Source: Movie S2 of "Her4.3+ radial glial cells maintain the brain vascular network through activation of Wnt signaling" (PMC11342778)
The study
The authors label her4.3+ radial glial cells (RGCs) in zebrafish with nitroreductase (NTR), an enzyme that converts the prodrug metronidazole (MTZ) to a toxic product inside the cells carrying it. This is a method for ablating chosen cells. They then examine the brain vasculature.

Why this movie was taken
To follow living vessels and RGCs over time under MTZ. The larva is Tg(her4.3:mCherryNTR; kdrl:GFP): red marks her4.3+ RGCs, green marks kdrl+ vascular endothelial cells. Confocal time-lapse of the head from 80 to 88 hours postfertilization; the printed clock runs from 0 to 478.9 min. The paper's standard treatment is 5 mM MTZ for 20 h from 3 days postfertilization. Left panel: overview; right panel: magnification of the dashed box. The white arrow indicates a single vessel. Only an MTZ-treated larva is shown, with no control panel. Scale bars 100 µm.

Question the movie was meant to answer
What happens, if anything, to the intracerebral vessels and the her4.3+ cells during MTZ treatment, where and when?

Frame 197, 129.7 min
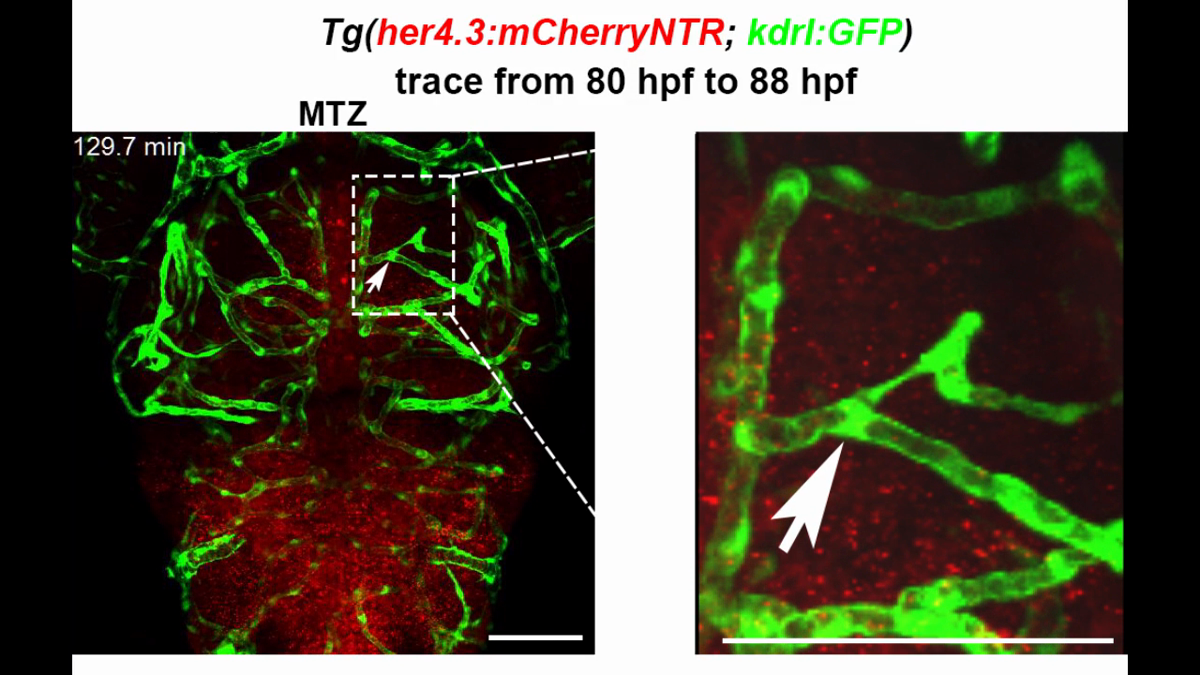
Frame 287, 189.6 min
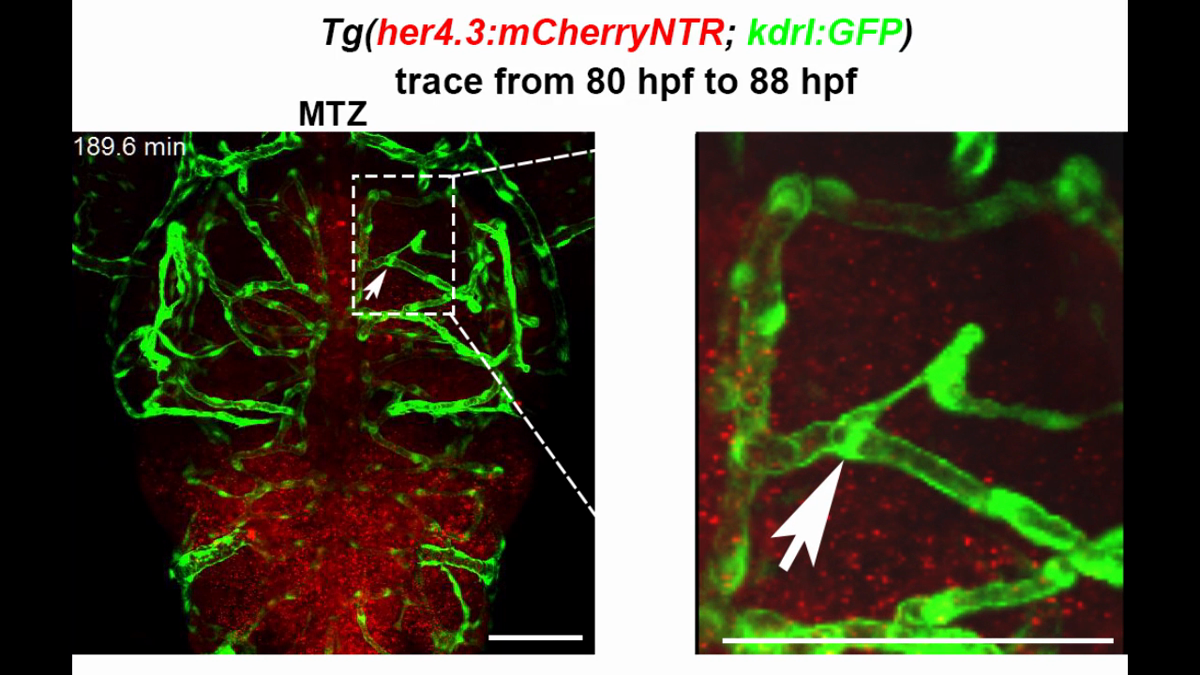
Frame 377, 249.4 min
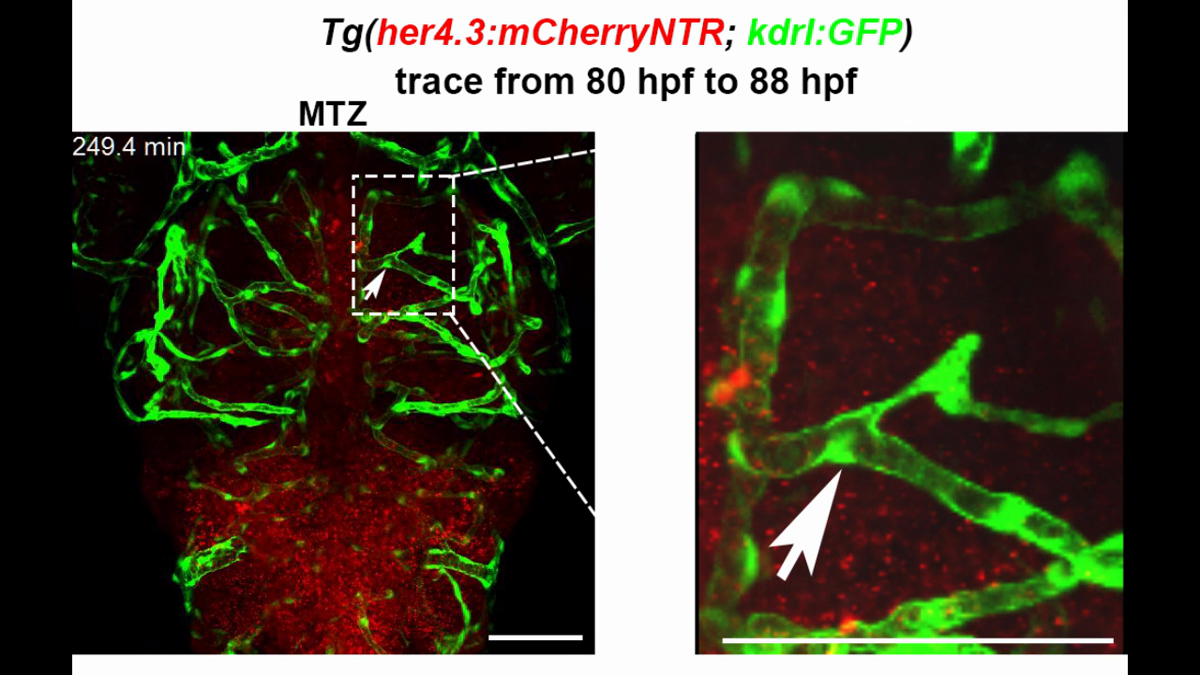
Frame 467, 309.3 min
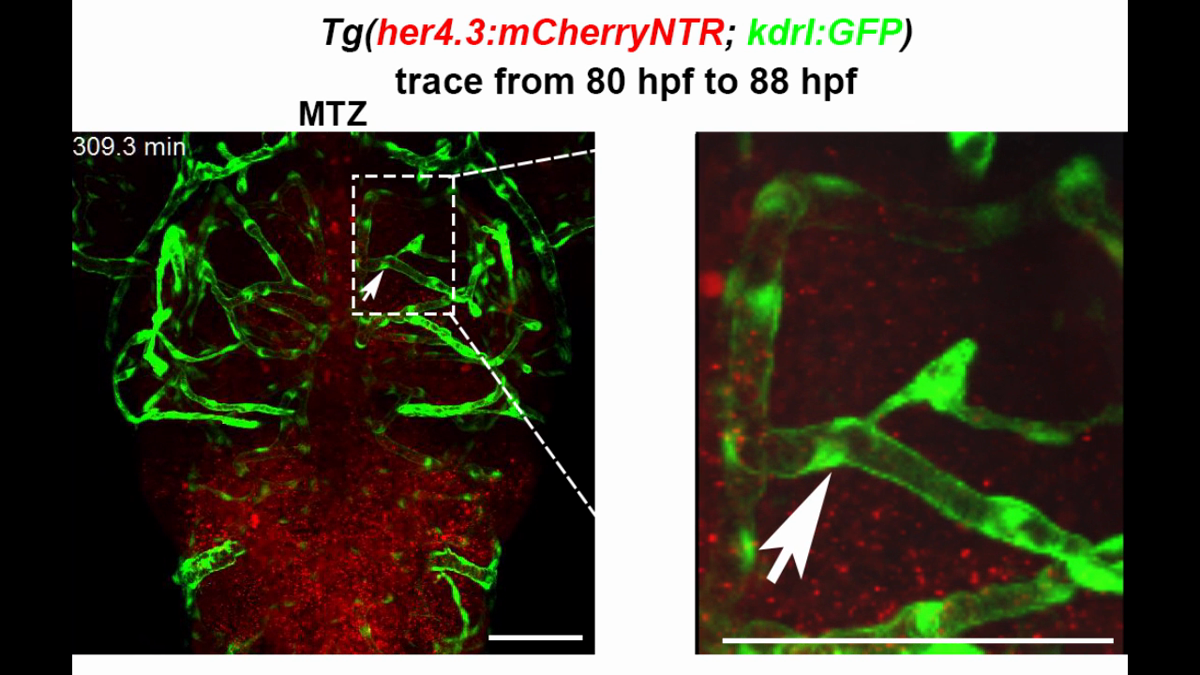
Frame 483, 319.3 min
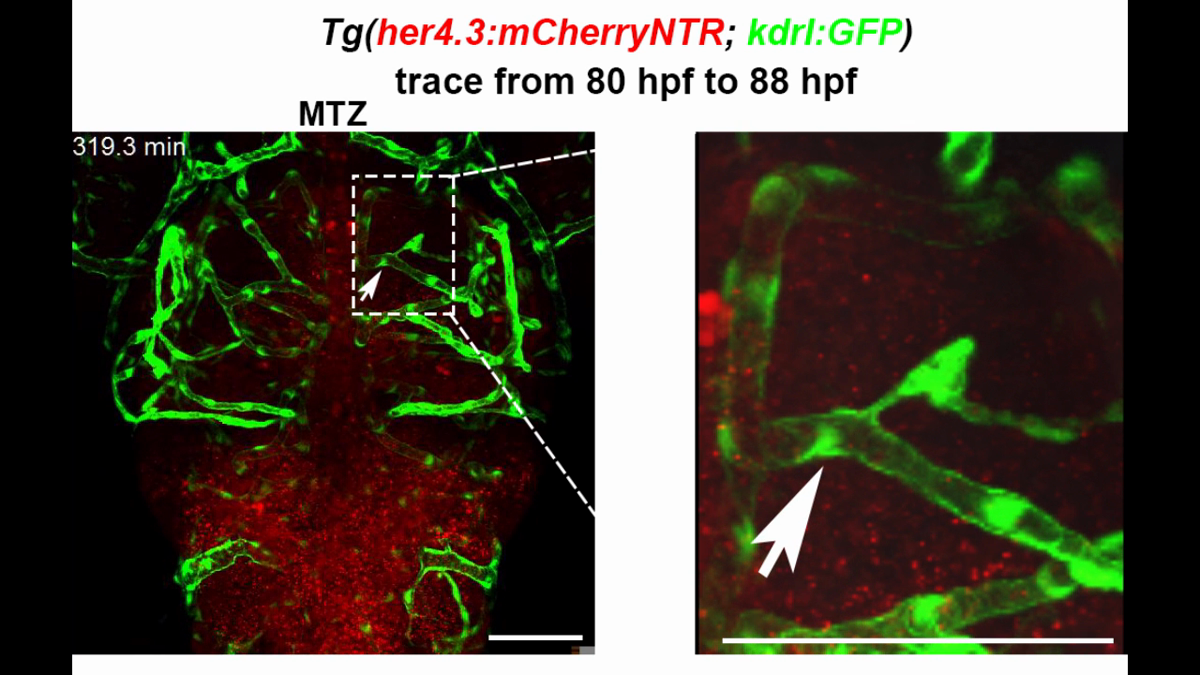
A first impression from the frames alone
Hindbrain inner vessels vanish early, where the radial glial reporter is strongest and lasts longest. Many kdrl:GFP segments cross the hindbrain in the first two hours. They are much sparser by about 160-190 min, and by about 350 min little remains but lateral loops. The arrowed midbrain vessel is still open and lumenized at 319 min. Yet hindbrain her4.3 mCherry stays abundant to the end, while midbrain puncta nearly disappear. If vessel loss simply followed local glial loss, the hindbrain should be protected. Possible explanations are glia that are functionally dead but still fluorescent, a diffusible or flow-mediated effect, or an imaged volume that drifted off deep hindbrain vessels and onto superficial glial signal. The notes follow the midbrain and do not draw out this mismatch.

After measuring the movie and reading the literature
Hindbrain vessels weaken first, glial glow lingers
In two zebrafish larvae whose radial glia were poisoned, fine vessels in the anterior hindbrain faded and broke up somewhat before midbrain vessels, while the local glial marker was still bright, but the lead was small in one larva and shifting imaging depth could not be ruled out.

The tests that would settle this could not be run: there are no depth-matched stacks, no timed glial death marker and no flow measure. What follows is order, not cause, in two treated larvae and one control.

Anterior hindbrain vessels lose contrast before midbrain vessels in 2 of 2 MTZ larvae, but by one frame in S2 (319 against 329 min) and by 75 min in S1 (270 against 345 min). Posterior hindbrain leads in S2 only (249 min), 1 of 2. The DMSO larva, 1 of 1, keeps its vessels. By eye, S2 hindbrain vessels thin and come apart where they lie, leaving threads and stationary round bodies by about 310 min. Measured piece extent does not show a regional difference in S2: it halves in hindbrain and left midbrain alike. In S1 it does. Right midbrain of S2 also starts declining as early as anterior hindbrain, and at 160-190 min the hindbrain is weakened, not empty.

In anterior hindbrain, vessels reach half contrast before red does in 2 of 2 larvae. This is not general: in posterior hindbrain of S1 both cross 80% together, and in one midbrain box of each larva red crosses 80% first. By 4 dpf hindbrain red is almost gone, so lasting red is a delay, not proof of healthy glia. The hindbrain carries most of the enzyme reporter, so early injury there is possible, and the idea that it should be protected does not follow. But bright posterior hindbrain in S1 does not lead, so brightness alone does not set the order.

Depth is a real problem. In S1 MTZ dorsal veins are cut off symmetrically from the midline although the endpoint figures show them surviving. In S2 a posterior vein flickers in and out, and two depth gauges drift in opposite senses. At 319-329 min both colours fall everywhere in one interval, then the hindbrain outline widens. Frame-to-frame jitter predicts almost none of the anterior hindbrain change, but a slow shift remains possible.

The paper reports the collapse; I found no regional timing in what I opened, and several figures stayed closed. Vessel regression after radial glial loss is known in mouse cortex. Injured but still fluorescent glia is the likeliest reading at about 45%, ahead of regional vessel fragility and depth.

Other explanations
1. Depth shift or clipping, as sole cause about 20%; as contributor near certain. FOR: in S1 MTZ the mesencephalic vein opens a symmetric midline gap of up to about 126 px from about 180 min and the dorsal midline vein disappears, yet Fig. 2C, 3C and 5C show these veins kept, so they most likely left the stack. In S2 a posterior vein's visible area jumps 116, 443, 129 px at 309-329 min, and anterior hindbrain contrast covaries weakly with that jitter (r -0.39, p 0.03). AGAINST: by eye, vessels break into bodies that stay put; jitter predicts only -1.1 of about -30 grey units, which cannot exclude a slow shift. The S2 depth gauges disagree: the posterior vein's area grows (149 to 330 px) while the mesencephalic vein's medial ends retreat (310 to about 292, 379 to about 395 px).
2. Regional vessel fragility (smaller, dimmer, younger or lower-flow vessels), about 22%. FOR: order inside hindbrain does not follow red. AGAINST: nothing tested.
3. Diffusible or flow-mediated effect, about 7%. Untested.
4. Threshold effect from dimmer hindbrain vessels, about 6%. Relative contrast argues against it; the S2 fragmentation ratio does not.
Late step: hindbrain outline widens about 8% in S2 just after 329 min and 298 to 349 px in S1 MTZ against 303 to 318 in control. Swelling, depth or both; not separable.

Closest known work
Nearest: PMC11342778 (source, opened): same collapse in the same line; in what I read, endpoints or whole-brain statements. What is left as new is only the regional order and, in anterior hindbrain, vessel loss before reporter loss.
PMC3551952 (opened, passages): radial glial loss by cell-cycle block in mouse cortex causes vessel regression; same principle, opposite Wnt direction, no such timing in passages read.
PMC5123865 (opened, passages): NTR/MTZ radial glia ablation in zebrafish gives excess trunk venous sprouts; same method, opposite outcome.
PMC6031709 (opened, passages): normal larval brain vessels prune with endothelial apoptosis at 3-3.5 dpf; sparse, not glia ablation.
PMC8276133 and PMC3419171 (abstracts only, not opened): glia-vessel contact; flow-driven midbrain pruning.

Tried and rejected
Absolute-threshold skeleton length was set aside because dim vessels, surface veins and an intruding posterior vein bias it; it gives weaker regional order, reported above. A check returned nothing and was rerun as a check. The posterior hindbrain correlation with depth jitter (r 0.69) was not used because the box overlaps the vein used as gauge. Bleaching as cause of vessel loss rejected: the 1 DMSO larva keeps green contrast and 82% of red. My first version said one to two hours of lead and treated piece extent as regional evidence in S2; both were too strong and are withdrawn. Reporter lag after death is inference: search a check gave only general NTR papers.

